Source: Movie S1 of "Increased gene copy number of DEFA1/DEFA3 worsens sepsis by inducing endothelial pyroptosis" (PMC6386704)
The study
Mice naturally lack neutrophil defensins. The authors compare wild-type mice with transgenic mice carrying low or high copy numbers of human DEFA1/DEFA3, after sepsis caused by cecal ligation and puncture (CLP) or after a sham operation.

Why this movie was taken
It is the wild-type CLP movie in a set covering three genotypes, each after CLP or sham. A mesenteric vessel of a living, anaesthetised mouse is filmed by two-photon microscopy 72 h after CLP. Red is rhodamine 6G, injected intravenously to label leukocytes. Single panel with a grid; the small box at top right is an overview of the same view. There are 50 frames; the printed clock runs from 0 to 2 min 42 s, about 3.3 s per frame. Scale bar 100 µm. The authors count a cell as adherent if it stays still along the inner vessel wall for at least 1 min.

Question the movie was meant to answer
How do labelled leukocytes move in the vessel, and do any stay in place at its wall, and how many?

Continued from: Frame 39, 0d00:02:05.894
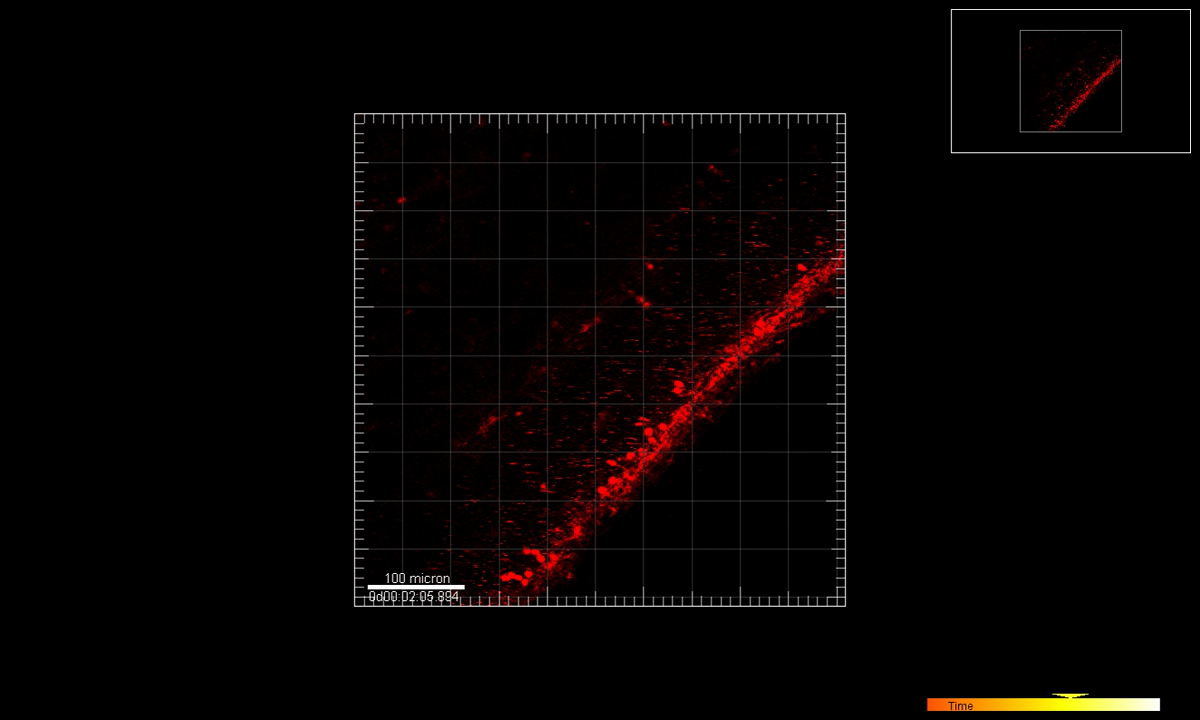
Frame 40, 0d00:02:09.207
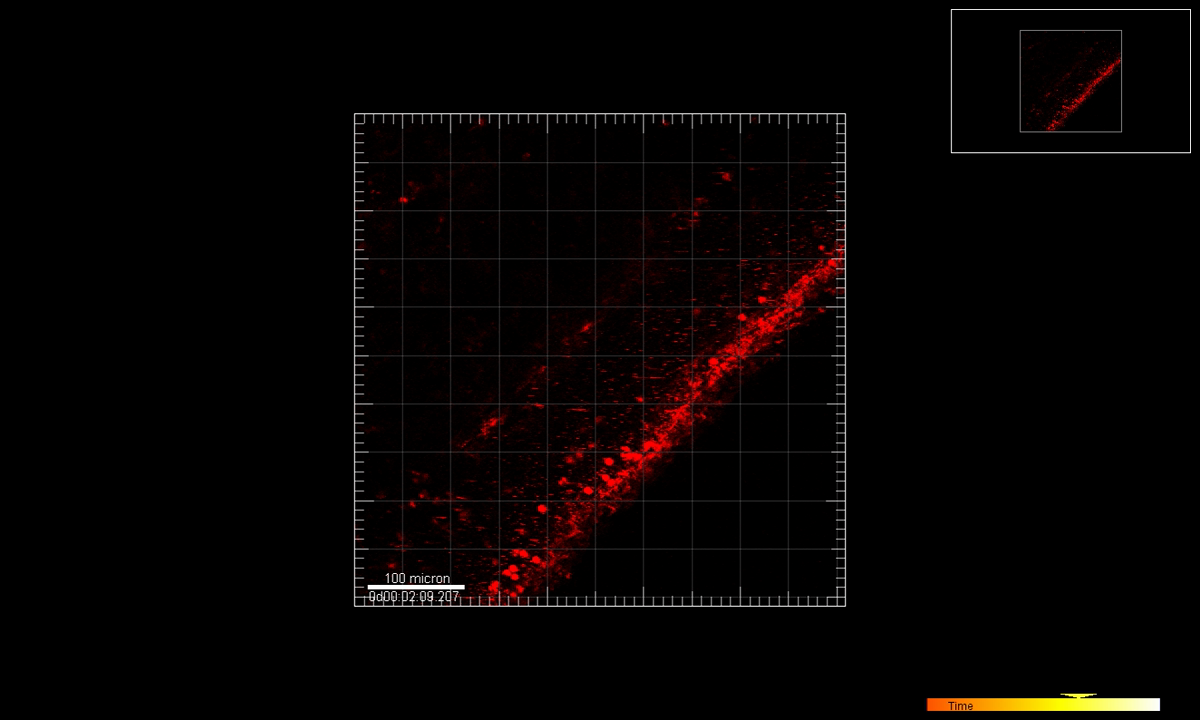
The endothelium is handling a spread-out stream of leukocytes rather than a compact pulse. About eight to ten rounded cells remain at mid-wall and about eight near the lower end, though mostly rearranged, while several now lie farther up the bright wall. The pair standing just above mid-wall and the cells on the upper faint wall have left their places. Dimmer bodies have entered the lumen near the lower end. Continued passage up the vessel with steady resupply explains this better than recruitment. The bright wall has moved about 3 µm toward the lumen, so a slight tissue or focus shift could reveal some lumenal cells.

The held body is still in place, now touched by a passing cell, and remains the only one with a long history there. Another mid-wall body recurs within about 4 µm, perhaps on longer-lived selectin bonds or early integrin contacts, but replacement is equally possible. For that cell, a 3.3 s hold is not adhesion.

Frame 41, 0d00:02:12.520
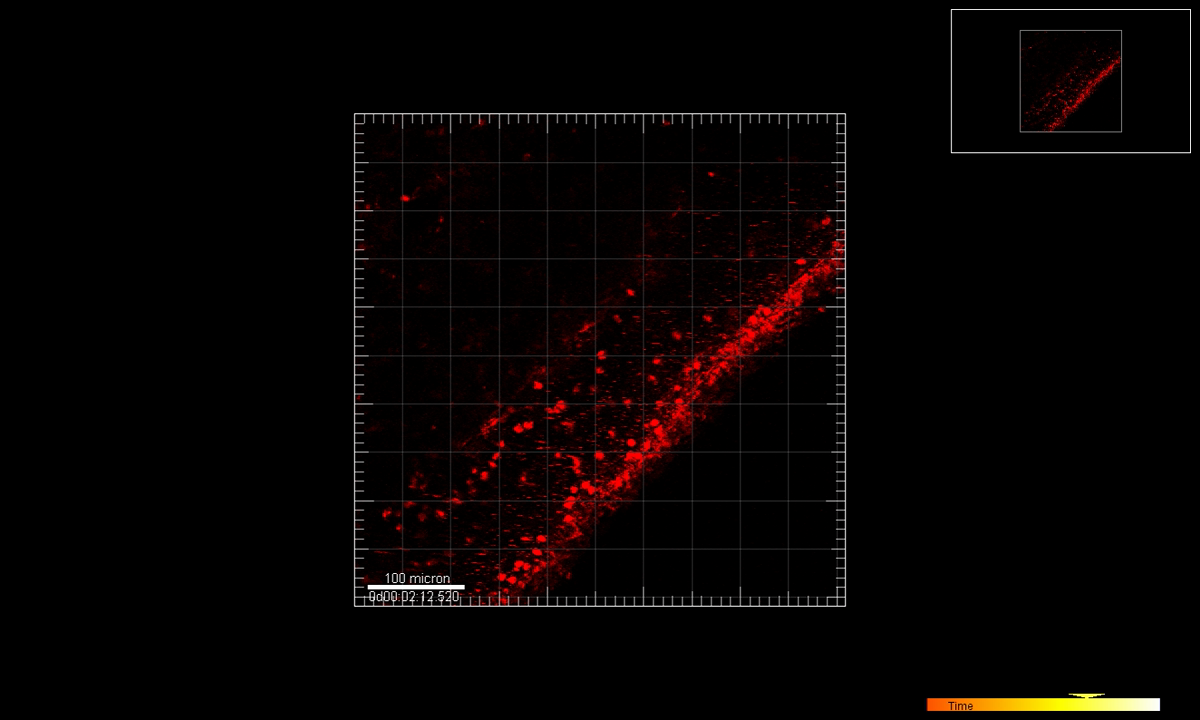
Slow leukocytes now occupy much of the vessel's width rather than mainly the bright wall. Within 3.3 s, roughly two dozen rounded cells have appeared through the lumen and beside the lower and middle faint wall, a fuller version of the scatter seen at 46 s. Central blood normally moves fastest, so cells drawn this round are probably near the vessel's roof or floor, rolling on selectins or carried in slow near-wall flow. A partial drop in flow could also reveal them. The bright wall has moved about 5 µm toward the lumen since 126 s, so a shift in tissue or focus may contribute. Persistent streaks argue against stasis.

A new group of about four cells higher on that wall could be mid-wall cells carried nearly 200 µm, about 60 µm/s, though identities remain unproven. The mid-wall and lower-end groups are again rearranged around the held body, which keeps its place. Sudden arrival is not adhesion: the newcomers have only just come into view.

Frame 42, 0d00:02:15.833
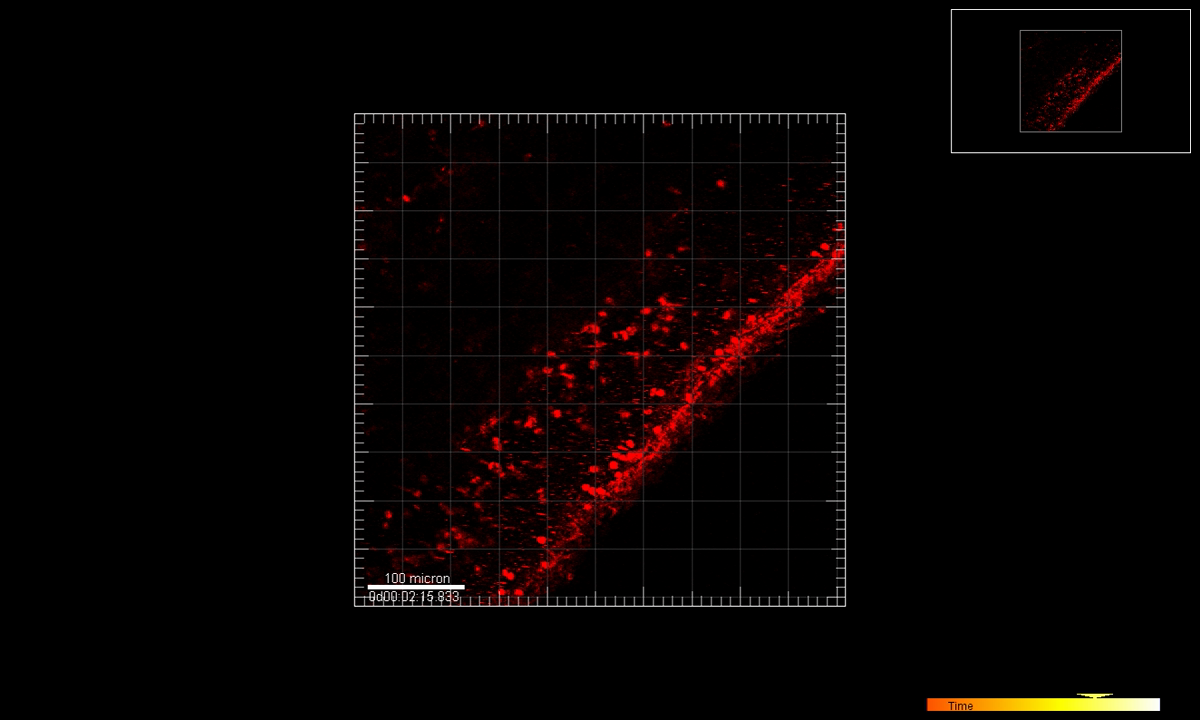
The broad stream of leukocytes keeps moving through the vessel, and few of its cells hold their places. About twenty rounded or stretched bodies now lie along the upper half of the faint wall and in the nearby lumen, where only a few sat 3.3 s ago. If they are the cells previously scattered lower down, they covered roughly 140 µm, about 40 µm/s, close to the earlier estimates. Several are drawn out along the scan lines, which supports continuing motion over recruitment.

The lower end has thinned to about five cells, and the higher group on the bright wall has largely dispersed. That wall has begun to move back, by about 2 µm, while rounded cells in the lumen have become no fewer, so the tissue or focus shift does not explain them all.

Of the mid-wall bodies that recur within a few micrometres, one is the long-held cell, now hemmed in by others. Its neighbours and one body near the lower end may be pausing on slow selectin bonds or early integrin contacts, but replacement remains possible, and 3.3 s is not adhesion.

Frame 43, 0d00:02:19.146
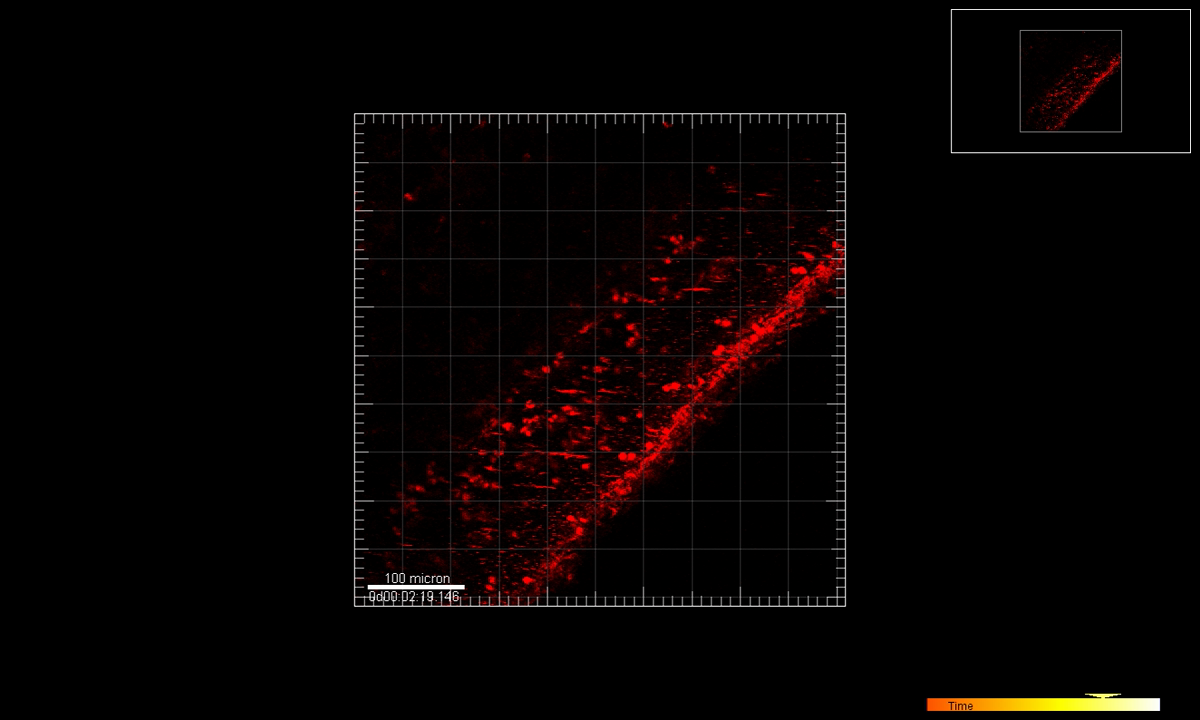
The endothelium is letting most of its mid-wall leukocytes go, but not the held one. About ten bodies have fallen to two clear round cells and a few blurred against the wall, so brief selectin bonds or slow near-wall flow explain the departing cells better than integrin arrest. One of the two is the long-standing body, still in place at 139 s; a brighter cell now touches its lower side. The body near the lower end that recurred 3.3 s ago has left, so it was at most pausing.

Just above mid-wall, a pair of cells lies about 15 µm farther up the vessel than a similar pair 3.3 s earlier. If these are the same cells, they moved at only 4–5 µm/s, which would suit bond-slowed rolling better than free flow.

In the lumen, several leukocyte-bright bodies are now drawn into streaks roughly 25–40 µm long, so some cells are travelling fast, probably farther from the wall or in quickening flow. Other rounded cells persist along the faint wall and in the lower lumen, so supply continues, mostly without adhesion.

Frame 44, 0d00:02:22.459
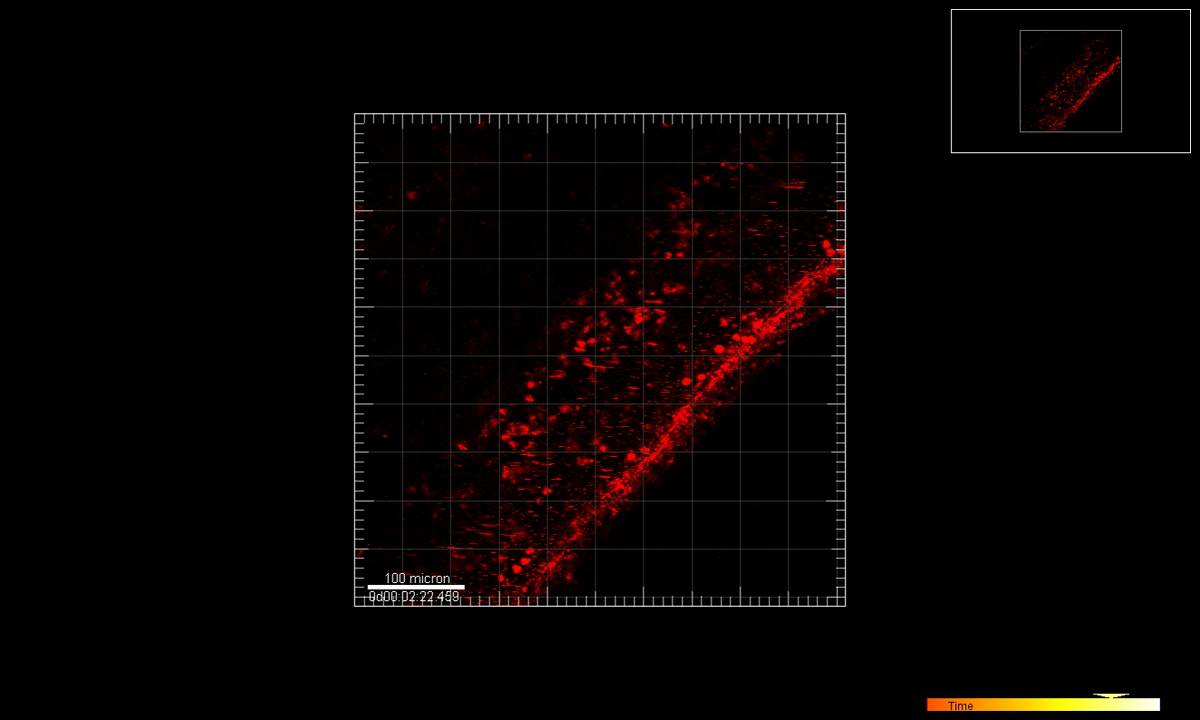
Leukocytes along the bright wall may be showing slow rolling, beside one that stays arrested. The pair just above mid-wall is now matched by two cells about 20–28 µm farther up the vessel, with their spacing nearly doubled. If they are the same cells, they moved at about 6–8 µm/s, close to the last estimate and in the same direction. Separation would fit each cell making and breaking its own selectin bonds, although replacement remains possible.

At mid-wall the brighter neighbour has gone, leaving the held body alone in its place at 142 s. One cell higher on the same wall overlaps an earlier position within a few micrometres, perhaps in a longer bond-mediated pause. Most other cells have rearranged, including the lower-end group.

Across the vessel, leukocytes now gather beside the middle of the faint wall, while most long lumenal streaks have gone. Passage up the vessel at about 40 µm/s could explain this, with margination keeping cells near the wall.

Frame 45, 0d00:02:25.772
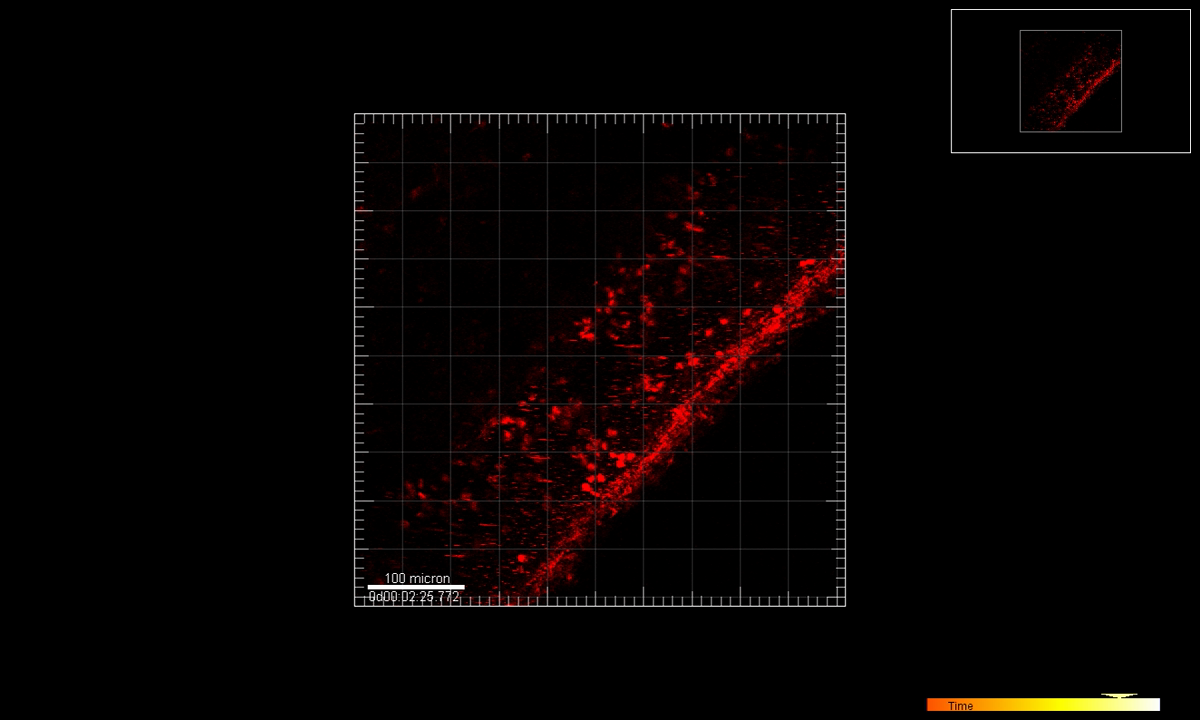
A fresh pulse of leukocytes has reached the mid-wall endothelium. About ten rounded bodies now stand there, some touching and others up to about 50 µm into the lumen, where only two or three sat 3.3 s ago, while the lower-end group has fallen to one. Travel from that end would need about 40 µm/s, as in earlier waves, but more cells arrived than were visible there, so others probably came from the lumen or another focal depth.

The slow-rolling reading of the pair gains only weak support: bodies 20–30 µm farther up would give 7–9 µm/s, but a third has appeared beside them, so identities are less certain.

The held mid-wall body is still in place at 146 s as newcomers crowd it. Another body higher up recurs within about 2 µm, perhaps through lasting selectin bonds or early integrin contacts, though replacement is equally possible there. The new arrivals show only that the endothelium is being visited; none has yet shown that it stays.

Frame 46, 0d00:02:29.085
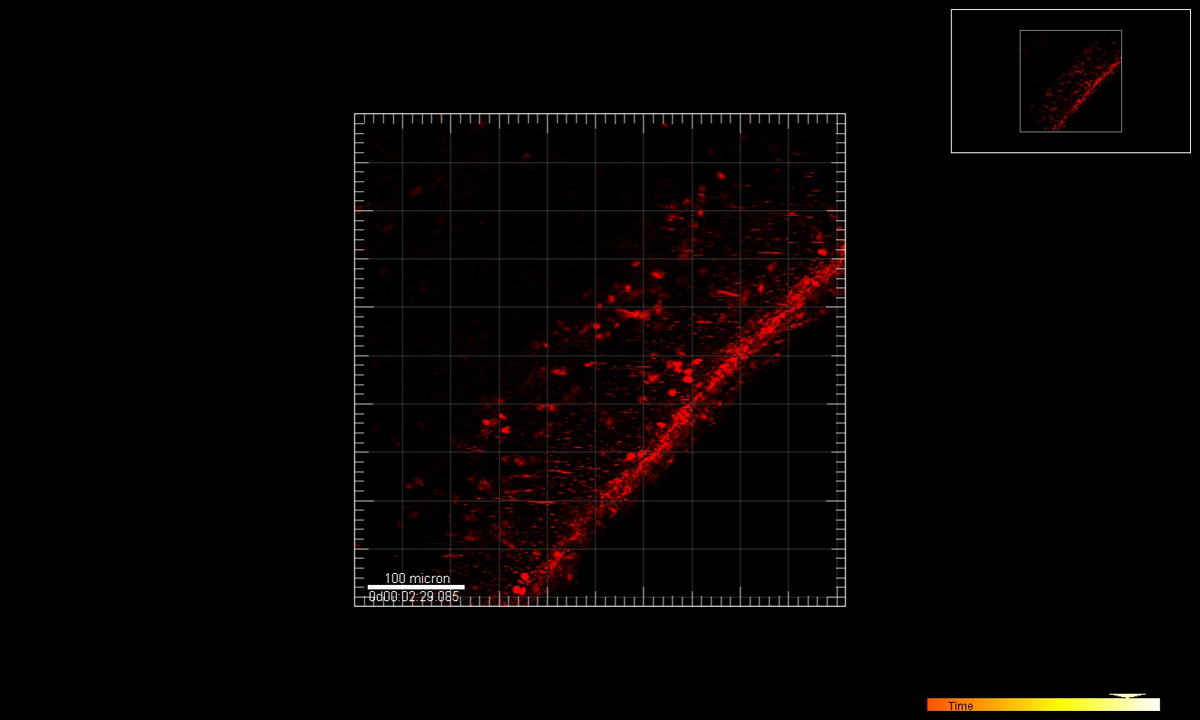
The latest pulse of leukocytes is moving up the bright wall instead of settling. Mid-wall falls from about ten rounded bodies to three or fewer, while about seven now sit roughly 120 µm farther up, beside the endothelium and slightly into the lumen. If this is the same group, it covered that distance at about 37 µm/s, close to earlier waves and suited to fast rolling on brief selectin bonds or slow near-wall flow.

The held body again stays while its neighbours leave, as it has after every pulse, now at 149 s. The contrast between one still cell and a dispersing crowd on the same stretch of wall suggests that this leukocyte, if it is one, has activated integrins while its neighbours have not.

The slow-rolling trio higher up cannot be matched convincingly: one body lies about 30 µm farther along, but its companions are unclear, weakening that reading.

Two or three leukocytes appear at the lower end, and most rounded lumenal bodies nearby give way to streaks. Supply and flow continue, with no new adhesion shown.

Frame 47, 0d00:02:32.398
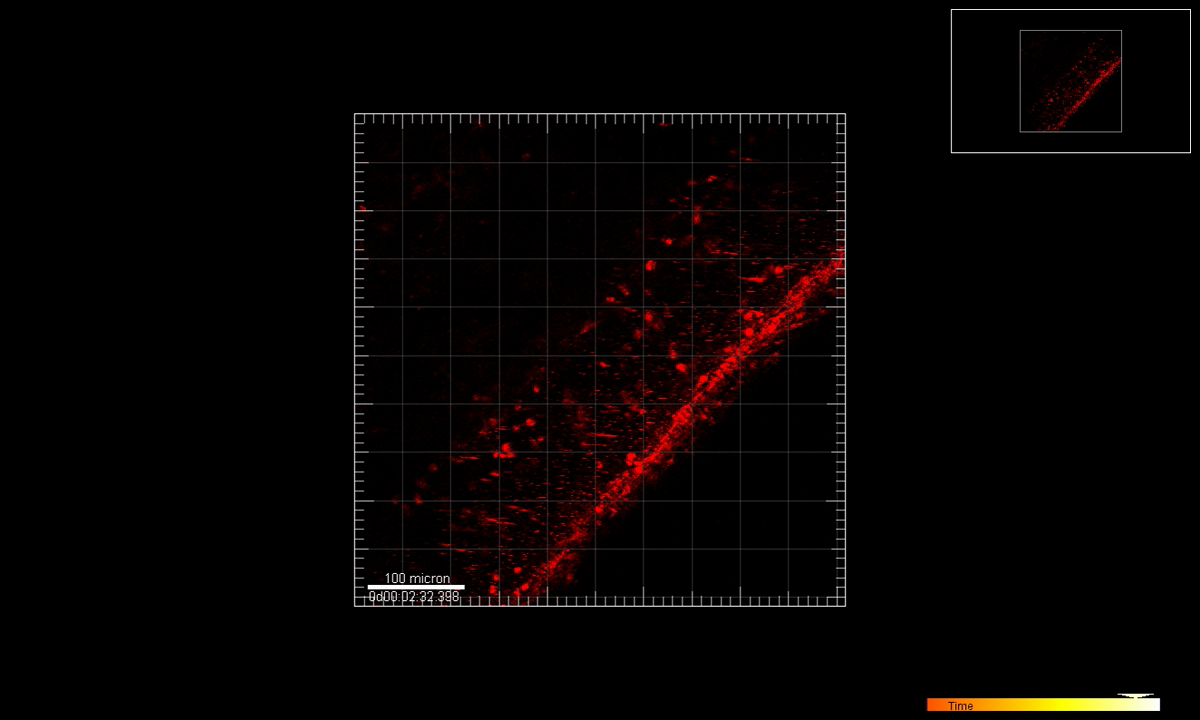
The pulse that climbed the bright wall is spreading out as it travels, and the endothelium still keeps few of its cells. Of the roughly seven leukocytes beside the upper part of that wall, about three bodies now lie 85–90 µm farther up. If they are the same cells, they moved at about 26 µm/s, slower than earlier waves. Cells making and breaking their own selectin bonds would disperse this way, but different near-wall flow speeds would do the same. One body remains within about 5 µm of the group's former place, as either a straggler or a newcomer.

At mid-wall the held body is unmoved at 152 s. One or two cells now touch its lower side, perhaps slowed where it disturbs the stream, although contact may be only overlap in the image.

Four or five leukocytes gather at the lower end, so supply continues, while those along the faint wall are rearranged. No adhesion beyond the single held body is shown.

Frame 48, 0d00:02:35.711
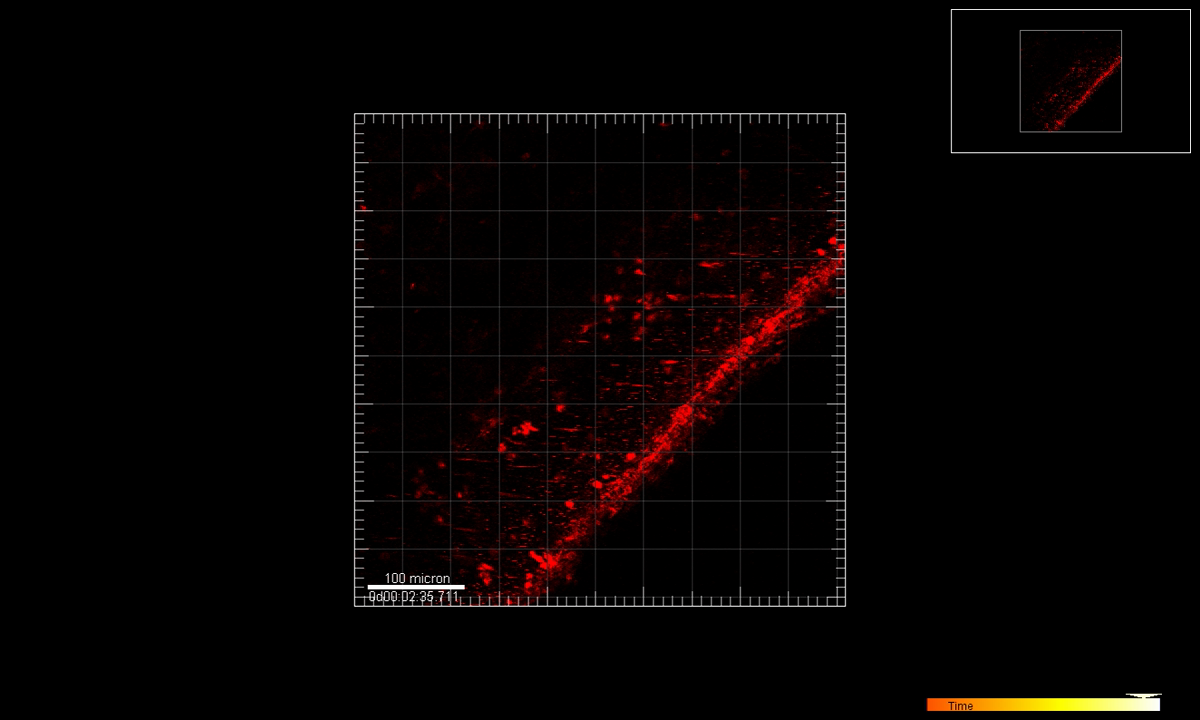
The endothelium clears most of its upper leukocytes while another pulse enters from the lower end. Two or three bodies now sit about 100 µm beyond the group seen high on the bright wall, near where the wall leaves the field. If they are the same cells, they moved at about 30 µm/s, as before. Three round cells now line the wall below mid-wall. Travel from the lower end would need roughly 27–37 µm/s, suiting fast rolling or slow near-wall flow, while touching leukocytes refill that end, probably as a bunched arrival instead of firm attachment.

The held mid-wall body stands alone again at 156 s, its touching companions gone. Its neighbours leave within one or two frames while it does not, so arrest explains it far better than chance replacement.

Across the lumen, about a dozen bodies gather near the middle of the faint wall, and another clump lies lower down. Streaks show continuing flow, so most of these are probably in transit.

